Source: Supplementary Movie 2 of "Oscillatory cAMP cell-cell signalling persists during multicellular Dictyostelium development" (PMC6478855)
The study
The authors express an Epac1-based FRET sensor for cAMP in the social amoeba Dictyostelium discoideum and image starved cells as they gather into multicellular structures, in wild type and in signalling mutants. Earlier work in such structures relied mainly on optical density (light scattering), which reflects cell movement and shape rather than cAMP itself.

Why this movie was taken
To test the sensor in larger cell groups, during the change from streaming aggregate to early mound, by recording cAMP and optical density together. Wild-type cells, no drug. Left: FRET ratio (465/525 nm emission) in false colour, scale 0.5 to 1.4; dark/purple is low, orange to yellow/white is high, and a higher ratio means more intracellular cAMP. Black is background. Right: optical density image of the same field. 10x objective; no scale bar or clock in the frames. Stated interval 10 s, total 120 min (720 frames, but only about half are distinct, so the image may change only about every 20 s).

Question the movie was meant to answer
How does intracellular cAMP vary in space and time in the aggregate, and how does this compare with the optical density image?

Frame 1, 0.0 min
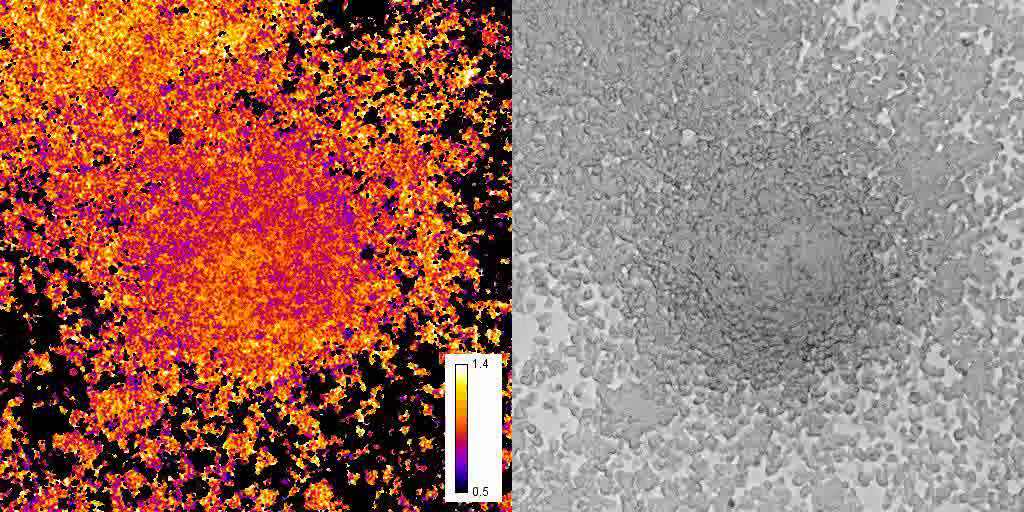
These starved Dictyostelium amoebae are gathering from a loose lawn into a mound, coordinated by the cAMP they pass from cell to cell. As known from other work, extracellular cAMP binds the receptor cAR1, which activates adenylyl cyclase ACA; the cell makes cAMP, secretes some and crawls toward the source. Receptor adaptation and phosphodiesterases (RegA inside, PdsA outside) then end the pulse, so excitation travels outward as a wave while cells move inward. The Epac1 sensor reports the intracellular cAMP itself, whereas optical density reports cell shape and packing, so the movie tests whether the two still agree as cells crowd together.

At the start, cells have already packed into a dense, rounded aggregate, still fed by a broad sheet of cells on one side and surrounded by scattered cells and small clumps. Cyclic AMP is uneven across it: a patch near the centre has a moderately raised FRET ratio, the surrounding flank is lower, and the feeding sheet is higher. These zones probably represent different phases of signalling, but one frame cannot separate a travelling wave from a fixed difference, and ratios in sparse cells are noisy. Optical density shows a smooth core within a darker, coarser ring, with no obvious counterpart to the high-cAMP sheet.

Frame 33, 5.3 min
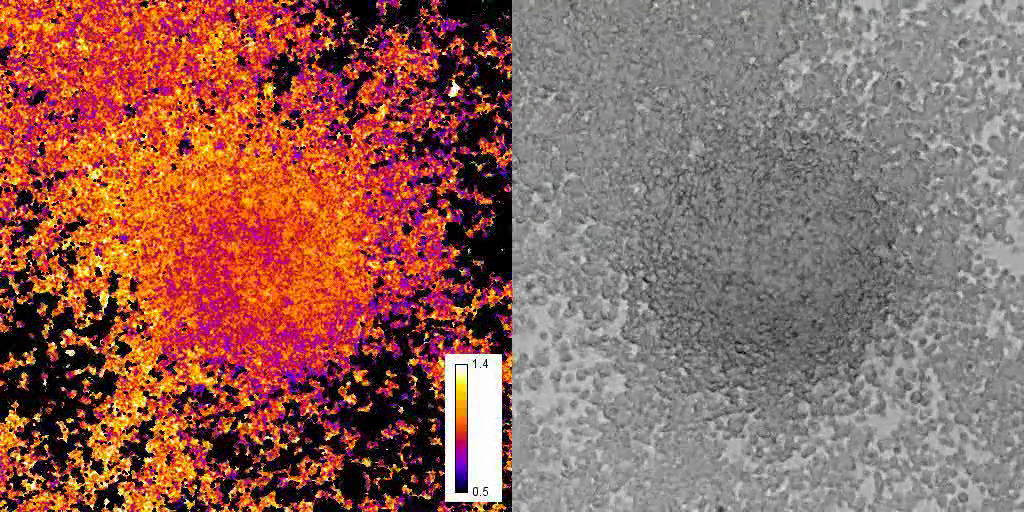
The aggregate is relaying cAMP as a rotating wave, which settles the earlier question: the zones are passing phases of signalling, not fixed differences. In the core, the high-ratio sector shifts from the centre and lower flank to the side, round through the part facing the feeding sheet and on to the opposite flank, clockwise as viewed. The starting pattern recurs at about 3.5 min, and the present one resembles 1.8 min, so one turn takes roughly 3.5 min. The feeding sheet rises and falls with it, as expected if a spiral arm sweeps outward.

Cells behind the front have low cAMP, probably because cAR1 has adapted and phosphodiesterase has cleared the pulse. The front can therefore advance only into recovered cells and keeps circling without needing a fixed pacemaker.

Meanwhile the mound's smooth core becomes less distinct, probably as cells pack or pile up, but the background darkens almost as much, so the darker mound is weak evidence of packing. Optical density shows no band by eye. Averaged over the mound, only a trace, about 0.4% of its brightness, turns with the cAMP sector, so any linked change in cell shape is barely detectable here.

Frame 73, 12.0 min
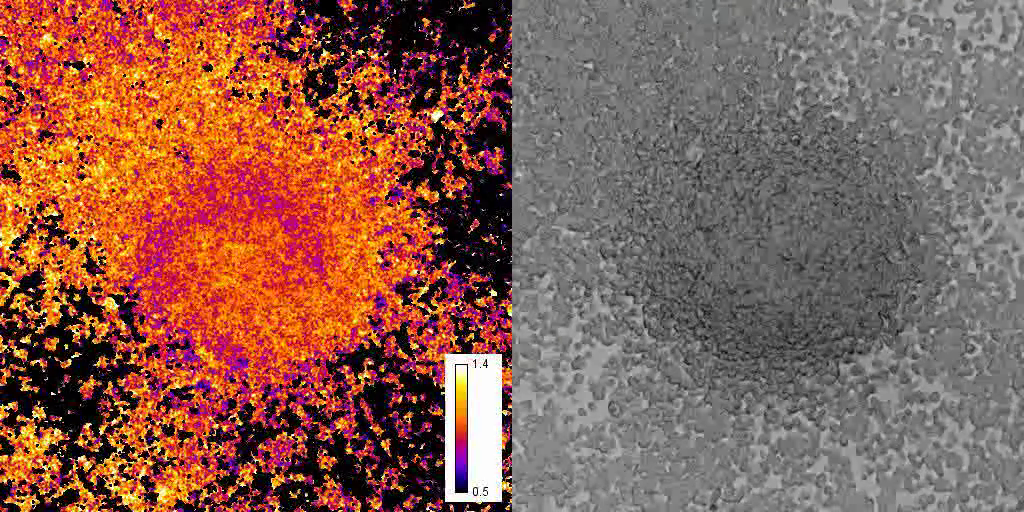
The spiral keeps driving the aggregate, and its arm can now be followed out of the core. The low-cAMP sector runs clockwise from the lower-left flank (5.3 min), over the side facing the feeding sheet (6.5 min), to the opposite, lower flank (7.5 min), and back by 8.7 min. About two turns fit this interval, at a little over 3 min each, perhaps slightly faster than my earlier 3.5 min. At 12.0 min the low zone curls as an arc around a higher-cAMP centre, as expected for cells recovering behind a spiral front.

The feeding sheet peaks after the mound's edge: high cAMP at the border at 8.7 min reaches farther out by 9.9 min. This supports outward relay, probably giving incoming cells a repeated cue to move toward the mound.

The mound's lower border is sharper, probably as loose cells join or compact, though the whole optical density image has darkened, so darkness alone is weak evidence. By eye optical density shows no rotating band, but a ripple of just under 1% of the mound's brightness turns with the cAMP wave, brightest about half a minute after local cAMP peaks. Relay therefore probably already alters cell shape or packing slightly, as optical density waves are held to do in other work (PMC6345914).

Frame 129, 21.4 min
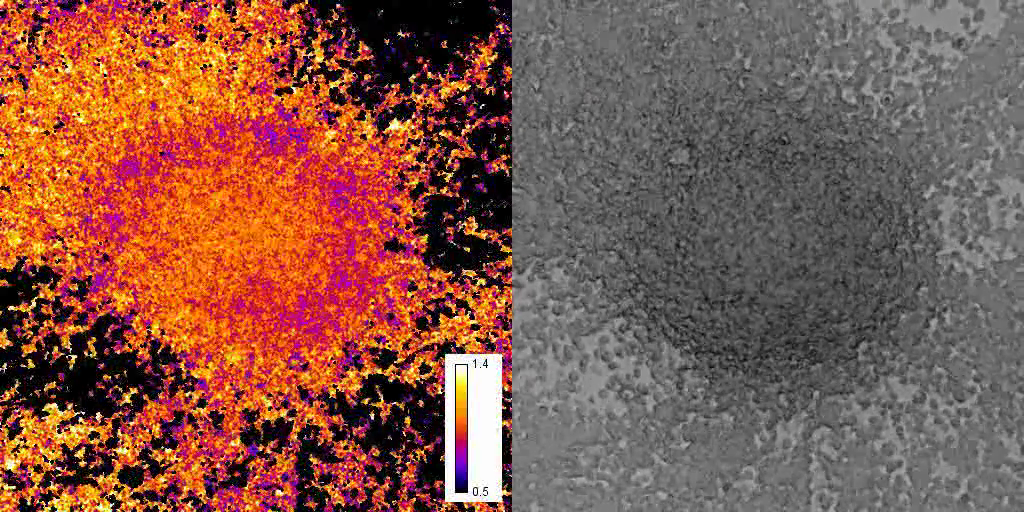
The spiral keeps turning clockwise, and its period has shortened to about 2.8 min while its centre stays almost fixed in the mound. Every 3.1 min or so the recovering, low-cAMP arc returns almost to the same place, but a little further along. It hugs the centre at 12.0 min, lies wider at 15.2 and 18.2 min, and by 21.4 min borders the mound as a broken ring around a higher-cAMP core. In the opposite phase, the low patch in the core moves from the lower side (13.5 min) to the lower left (16.7 min) and then near the centre (19.9 min). In other work, spiral periods also shorten as aggregation proceeds, because cells become more excitable as waves come more often (PMC10027319); faster recovery from adaptation or cAMP breakdown may contribute here.

The nearby feeding sheet still rises and falls with these turns, so relay continues outward. Gaps open beside the mound, especially on its far side from the sheet's attachment, as scattered cells withdraw, probably inward. Optical density mainly shows packing, but a ripple of about 1% turns with the cAMP wave, too faint to pick out in single images.

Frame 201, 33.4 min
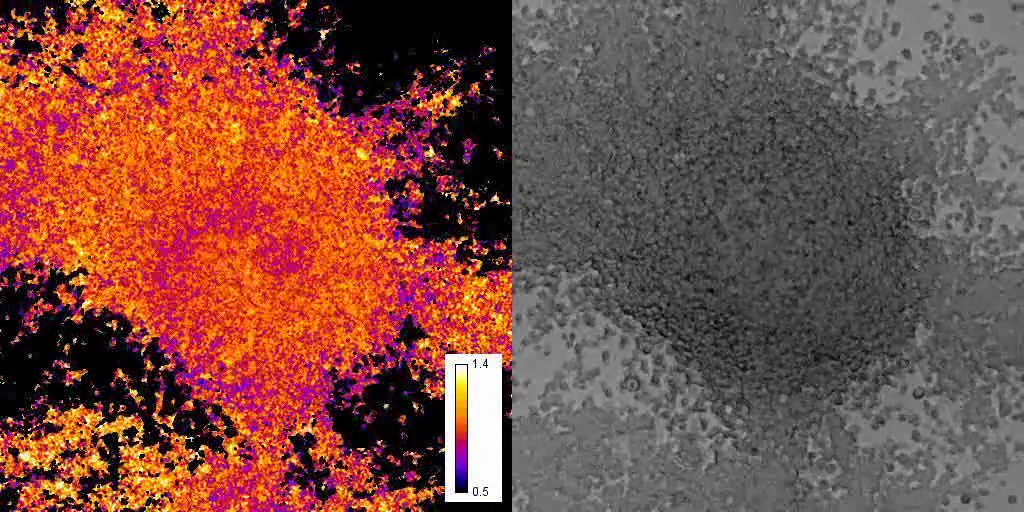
The spiral keeps relaying cAMP, and its period has shortened again, to about 2.65 min. The low-cAMP, recovering zone is a broad ring near the mound's edge at 21.4 min, a tighter arc at 23.4 min and a small curl beside the centre at 25.4 min, and the same sequence recurs from 29.4 to 33.4 min. Three turns in 8 min fit both this repeat and the earlier trend. The ring's apparent shrinkage is then a sampling effect, with waves still travelling outward. At matching phases the feeding sheet's ratio is lower than before, perhaps because its cells now make smaller pulses or clear cAMP faster.

The surrounding cells are collecting into stream-like arms. Gaps widen along the mound's lower flanks, leaving a bridge of cells below and another at the side. Low cAMP reaches into the lower bridge at 31.4–33.4 min after a higher ratio at 29.4 min, so these cells probably receive the relayed signal. Optical density shows the mound's edge and attached sheet becoming better defined. Beneath that slow change a faint ripple of about 1% turns with the cAMP wave and lags it by roughly half a minute, so cell shape or packing probably responds to each pulse.

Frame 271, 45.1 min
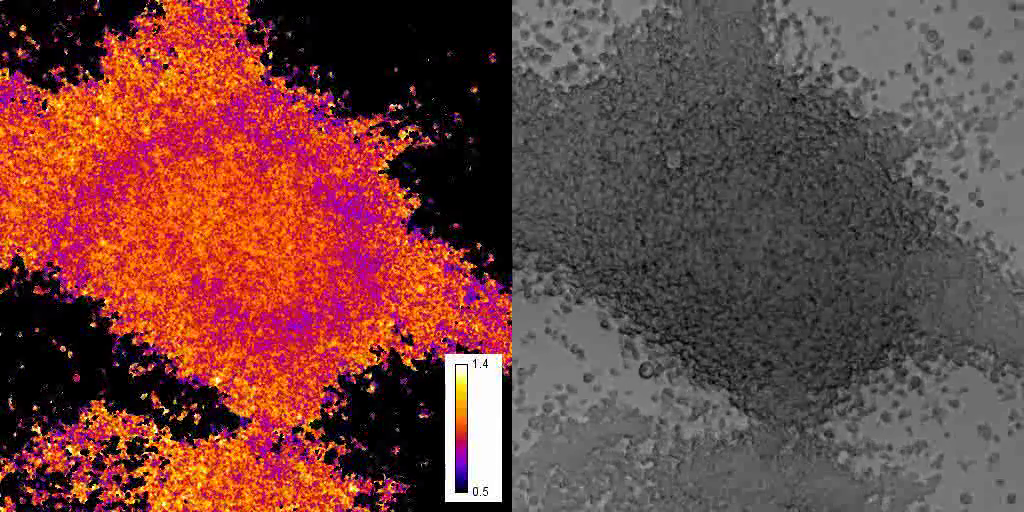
The spiral now runs at a nearly steady pace while the cells it recruits condense into discrete streams. The low-cAMP curl beside the centre at 33.4 min recurs at 41.3 min, and the broad recovering ring of 37.3 min recurs at 45.1 min. Three turns in just under 8 min give about 2.6 min each, so the earlier shortening has slowed, perhaps because cells need that long to recover from adaptation.

Successive turns coexist: at 43.1 min a low patch in the core sits inside an older low arc at the edge. At 45.1 min the side stream has higher cAMP near the mound and lower cAMP farther out, consistent with waves passing along it.

The feeding sheet has split into two arms, and the lower bridge has thinned to a neck, as cells probably move inward and adhere to one another. The neck's ratio still changes, so relay probably crosses it. Optical density shows this reshaping clearly. When images a minute apart are compared, it also shows a faint spiral turning clockwise with the cAMP wave, so the cells' shape or packing is beginning to reveal the signal.

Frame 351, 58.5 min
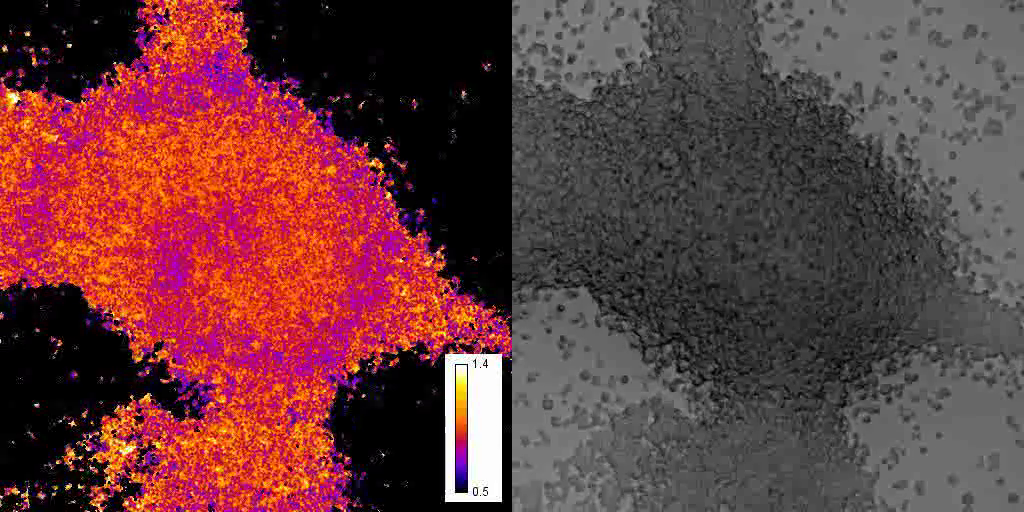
The spiral keeps turning, a little faster, while the cells it recruits draw into thicker, better-defined streams. The recovering, low-cAMP ring is broad at 45.1 min, tightens to a curl beside the centre by 51.8-54.0 min, then reappears near the mound's edge at 56.3 min. Followed continuously, the 45.1 min pattern returns five times by about 57.7 min, so each turn takes about 2.5 min and the period is still shortening gently. As before, the apparent tightening comes from sampling slightly faster than the rotation.

At 54.0 min low cAMP crosses the lower neck and the bases of the upper and side streams while the core already holds the next low curl. One wave therefore probably reaches several streams as another forms behind it.

The neck, which I described as thinning, has since widened into a stout stream, probably as cells from the loose group below move in and adhere. The upper arm has narrowed, and short projections on the mound's flank have withdrawn. Optical density records this compaction, and comparing images a minute apart also shows a clear spiral band circling the mound with the cAMP wave. It brightens about half a minute after local cAMP peaks, probably as cells change shape or packing in response.

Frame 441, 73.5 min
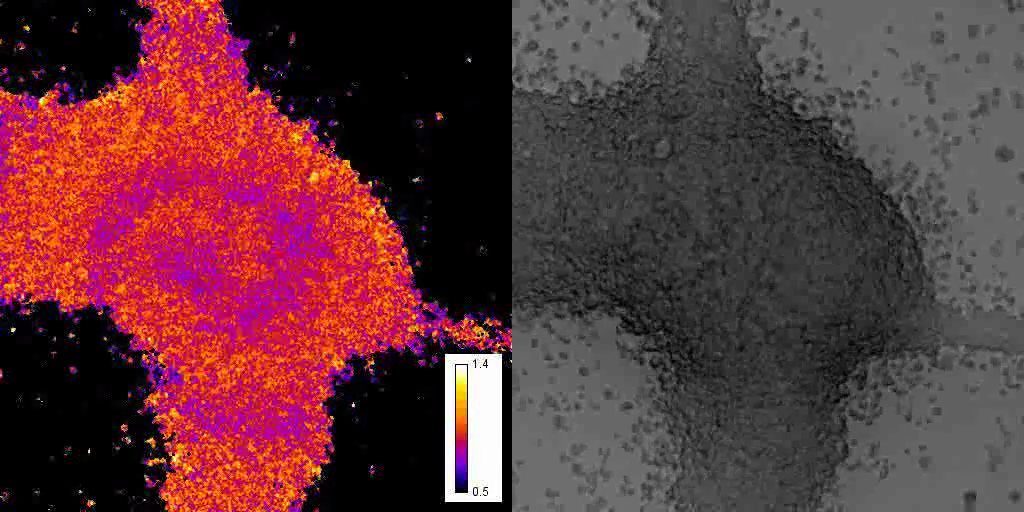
The spiral keeps turning clockwise and continues to speed up. In views 2.5 min apart, the low-cAMP arc sits left of the centre at 58.5-61.0 min, arches over it by 66.0 min, lies on the far side from the feeding sheet at 68.5-71.0 min, and curls round below the centre by 73.5 min. Continued relay makes each step just over one full turn, and crests counted in turn give about 2.3 min per rotation. From about 69 min the rhythm becomes uneven: low phases in the core broaden, and crests vary in spacing and strength from one part of the mound to another. Cells may now be excited before all have recovered equally, so some answer a wave weakly.

Waves still travel outward, passing from the mound's lower border down the lower stream.

Meanwhile, cells gather against this flow of signal: the loose group beside the lower stream is absorbed into a compact column, and the side stream thins to a narrow thread, probably as its cells enter the mound faster than they are replaced. Optical density shows a rounder flank with a darker rim, probably cells piling up. Comparing images a minute apart also reveals a spiral band that turns with the cAMP wave, about a quarter turn behind it.

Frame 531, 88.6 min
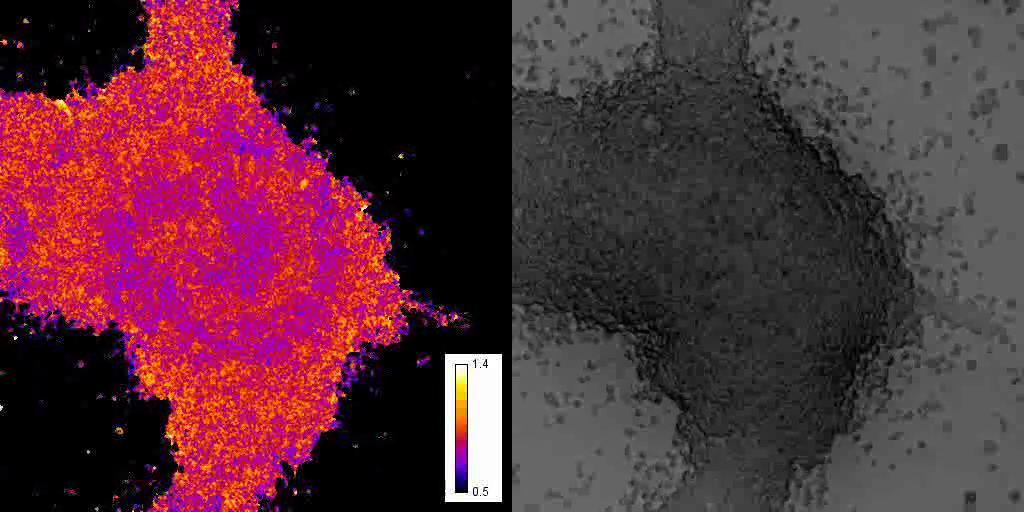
The spiral turns at its fastest yet, and the relay becomes uneven while the streams empty into the mound. From about 80 min, crests in the mound's lower half follow each other every 1.8-2.0 min, whereas fewer separate crests appear in the upper mound, where some waves are weak, merge or fade. Strong and weak pulses alternate in places, probably because cells are excited again before fully recovering. The arms coil tightly, and the swing in ratio shrinks slightly in the core, so the lower, more diffuse core at 88.6 min probably reflects weak, crowded waves as well as wave phase.

Waves still run outward. A wave takes only about 1.5 min to travel down the lower stream, so the low-cAMP band seen farther out in successive views from 73.5 to 81.1 min is a series of waves rather than one slow one.

The side stream's outer end withdraws after 78.6 min, leaving a short stub and a faint optical density trace, perhaps slime or a few stragglers. The lower stream broadens at its base but narrows farther out, probably as cells crowd inward. The mound's far flank draws in and darkens, consistent with cells piling up. Optical density also carries a rotating band, of about 2% of the mound's brightness, at the cAMP rhythm.

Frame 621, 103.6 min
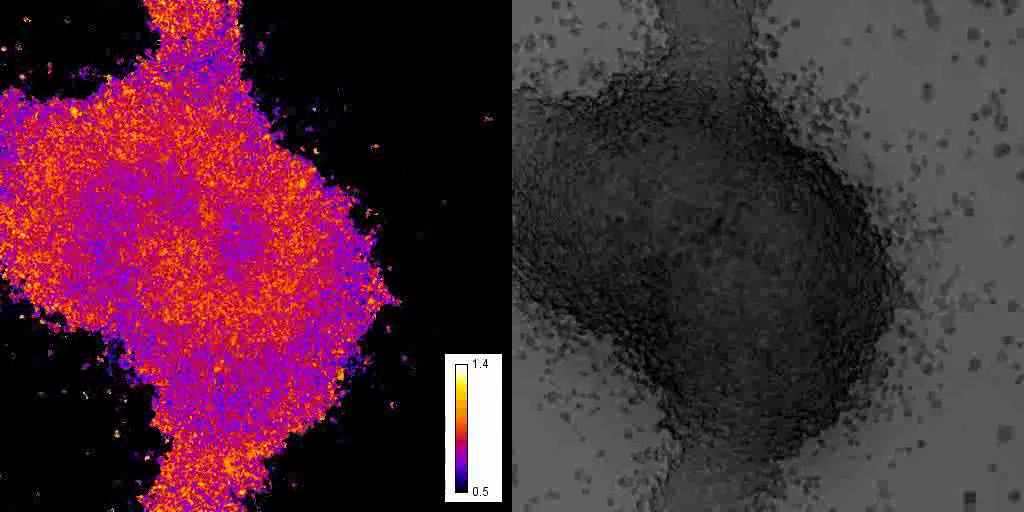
The spiral recovers a steady rhythm after an uneven spell. Until about 92 min crests in the lower mound still come roughly every 1.8-2.0 min, and some fail to reach the upper mound or streams as separate pulses. A strong, orderly arm then re-forms, its centre now slightly nearer the feeding sheet, and turns about every 2.25 min. Cells may be taking longer to recover from adaptation, or the spiral's tip may have settled in a new place. Views 2.5 min apart then hold a little more than one turn, so the low-cAMP, recovering arc beside the core appears to creep clockwise and outward from 93.6 to 101.1 min. By 103.6 min low cAMP reaches the bases of the upper and lower streams while a new low patch occupies the core, so outward relay continues.

The swing in core cAMP also recovers from about 93 min, so its diffuse state at 88.6 min was not a lasting loss of pulses.

The side stub is nearly gone and the lower stream narrows below a rounded shoulder, probably as cells enter the mound. Optical density shows a thicker dark rim around a smoother core, suggesting cells piling up. Differences between images a minute apart show a strong spiral band as well, turning with the cAMP wave and brightest about half a minute after it.

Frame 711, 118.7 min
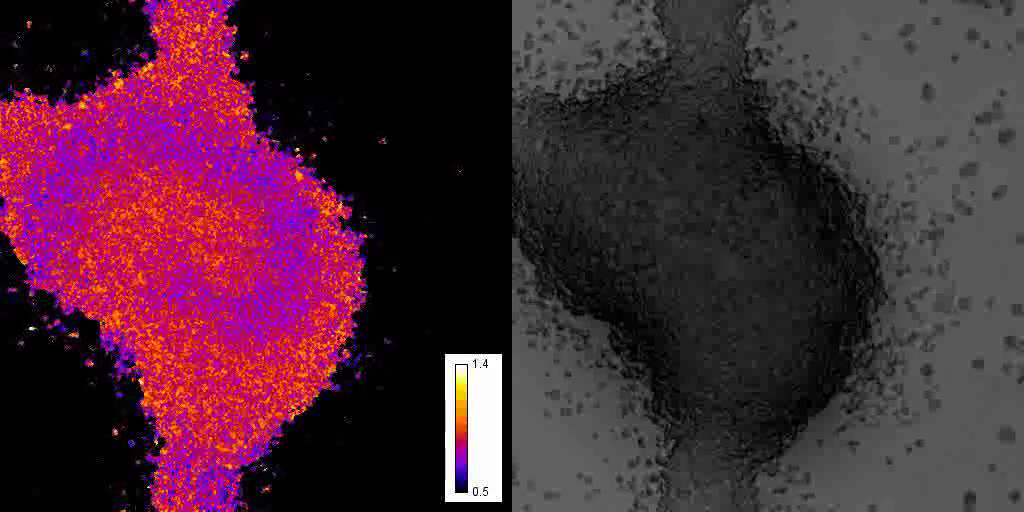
The spiral keeps a steady rhythm as the aggregate closes up into an early mound. The low-cAMP, recovering arc caps the core at 106.1-108.6 min, then widens step by step, its trailing part extending clockwise below the core. By 118.7 min it is a broad arc near the mound's edge around a higher-cAMP centre. Each 2.5 min step holds slightly more than one turn, and the period is about 2.3 min, close to the 2.47 min reported for loose mounds in other work (PMC6345914). The low band at the base of the lower stream appears farther out over the same steps, so relay still reaches cells that are yet to enter.

The last spur on the far flank withdraws by 113.6 min, and the lower stream narrows, probably as cells are pulled inward and adhere. Optical density shows a smoother outline and thicker dark rim, but no tip yet. Single images hide it, but differences between images a minute apart show a strong spiral band, nearly 5% of the mound's brightness, turning clockwise with cAMP. Its brightness peaks about half a minute after cAMP, probably because cells change shape or move in response to each pulse, so the two readouts agree on rhythm and rotation in the crowded mound.

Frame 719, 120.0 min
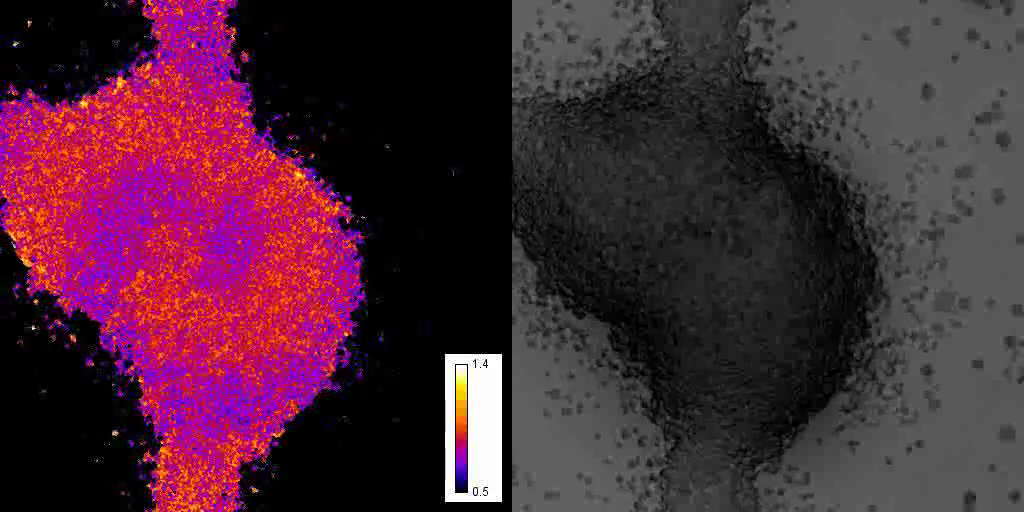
The spiral completes roughly another half turn, and this closely spaced sequence shows directly the outward travel that wider sampling had partly disguised. The low-cAMP, recovering arc around the core at 118.7 min spreads to the mound's edge by 119.3-119.5 min, reaching the feeding sheet and the bases of both streams. Behind it, a new low patch appears beside the centre by about 119 min, then curls clockwise over the core to its far side by 120.0 min. The lower stream switches from low to high cAMP farther out, and from high to low at its base, as expected about half a period later. This fits a period of about 2.3 min.

The mound's outline barely changes meanwhile, so the wave is passed between cells far faster than cells move. To the eye optical density shows only faint shading shifts in the core, but these belong to a band that turns with the cAMP arc, about a quarter cycle behind it. Over two hours, organised cAMP waves persist as streams become an early mound. Optical density records the reshaping most plainly and the wave only as a small ripple on top of it.

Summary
Starved amoebae gather by relaying cAMP: as known from other work, cAR1 activates ACA, secreted cAMP excites neighbours, and adaptation and phosphodiesterases then let cells recover. Here the relay forms a self-sustaining spiral that turns clockwise from the first minutes to the end. Its period shortens from about 3.5 min to 2.8 min by 12-21 min, 2.6 min by 45 min, 2.5 min by 58 min and 2.3 min by 73 min. Between about 69 and 92 min the rhythm is uneven: at its fastest, crests in the lower mound come every 1.8-2.0 min, while some weaken or merge before reaching the upper mound and streams. A steady spiral then returns, at about 2.3 min per turn.

Low-cAMP, recovering bands spread outward from the core into the feeding sheet and streams while cells gathered inward. The broad lawn condensed into arms by 33-58 min, the side stream shrank to a stub by 88.6 min, and the lower stream narrowed as its cells probably entered the mound. By 120 min an early mound had a compact, darker rim and no visible tip, yet the waves continued.

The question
Intracellular cAMP varies as a rotating wave that spreads outward through the mound and streams, with a period of roughly 2-3.5 min. Optical density shows, most plainly, the slow gathering, packing and rounding of cells. Beneath that it carries the same clockwise spiral at the same period: a ripple of about 1% of the mound's brightness or less in the first half hour, nearly 2% by an hour and nearly 5% by 104-119 min. It is brightest about half a minute, or a quarter cycle, after local cAMP peaks. Single images hide it, but differences between images a minute apart show it weakly at 35 min, clearly at 56 min and strongly from 93 min.

The movie therefore answers both parts: the two readouts agree on rhythm and rotation, but optical density is a delayed and much weaker reporter, especially early. The delay fits a change in cell shape or movement that follows the cAMP pulse, although the movie does not show which. Overall dimming of the image makes the exact growth of the ripple uncertain, and one aggregate cannot show how general this is.

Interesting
First, the spiral shortens its period, falters and then settles at a slower pace. In other work, cells become more excitable as waves come more often (PMC10027319), and loose mounds oscillate about every 2.5 min (PMC6345914). Around 69-92 min the core may have outpaced the cells' recovery, so that some cells answered weakly. I am confident of the timing and unsure of the cause. Repeats in mutants with altered RegA or PdsA activity would test whether recovery sets the limit.

Second, both peak and trough ratios fall through the movie (in the mound, from about 0.99 and 0.90 to 0.89 and 0.81), while the swing between them stays near 0.08 after the first 20 min. Falling peaks therefore do not mean smaller pulses. Lower resting cAMP, bleaching or mound thickening could explain the drift. A cAMP-insensitive sensor and end-point calibration would separate these.

Third, scattered cells remain outside the mound at 120 min in optical density, mostly without measurable FRET signal. They may be non-aggregating "loners", known from other work (PMC7081983), or cells shed as the edge withdrew. I am confident they remain but unsure why. Tracking labelled cells and testing their response to added cAMP would help.

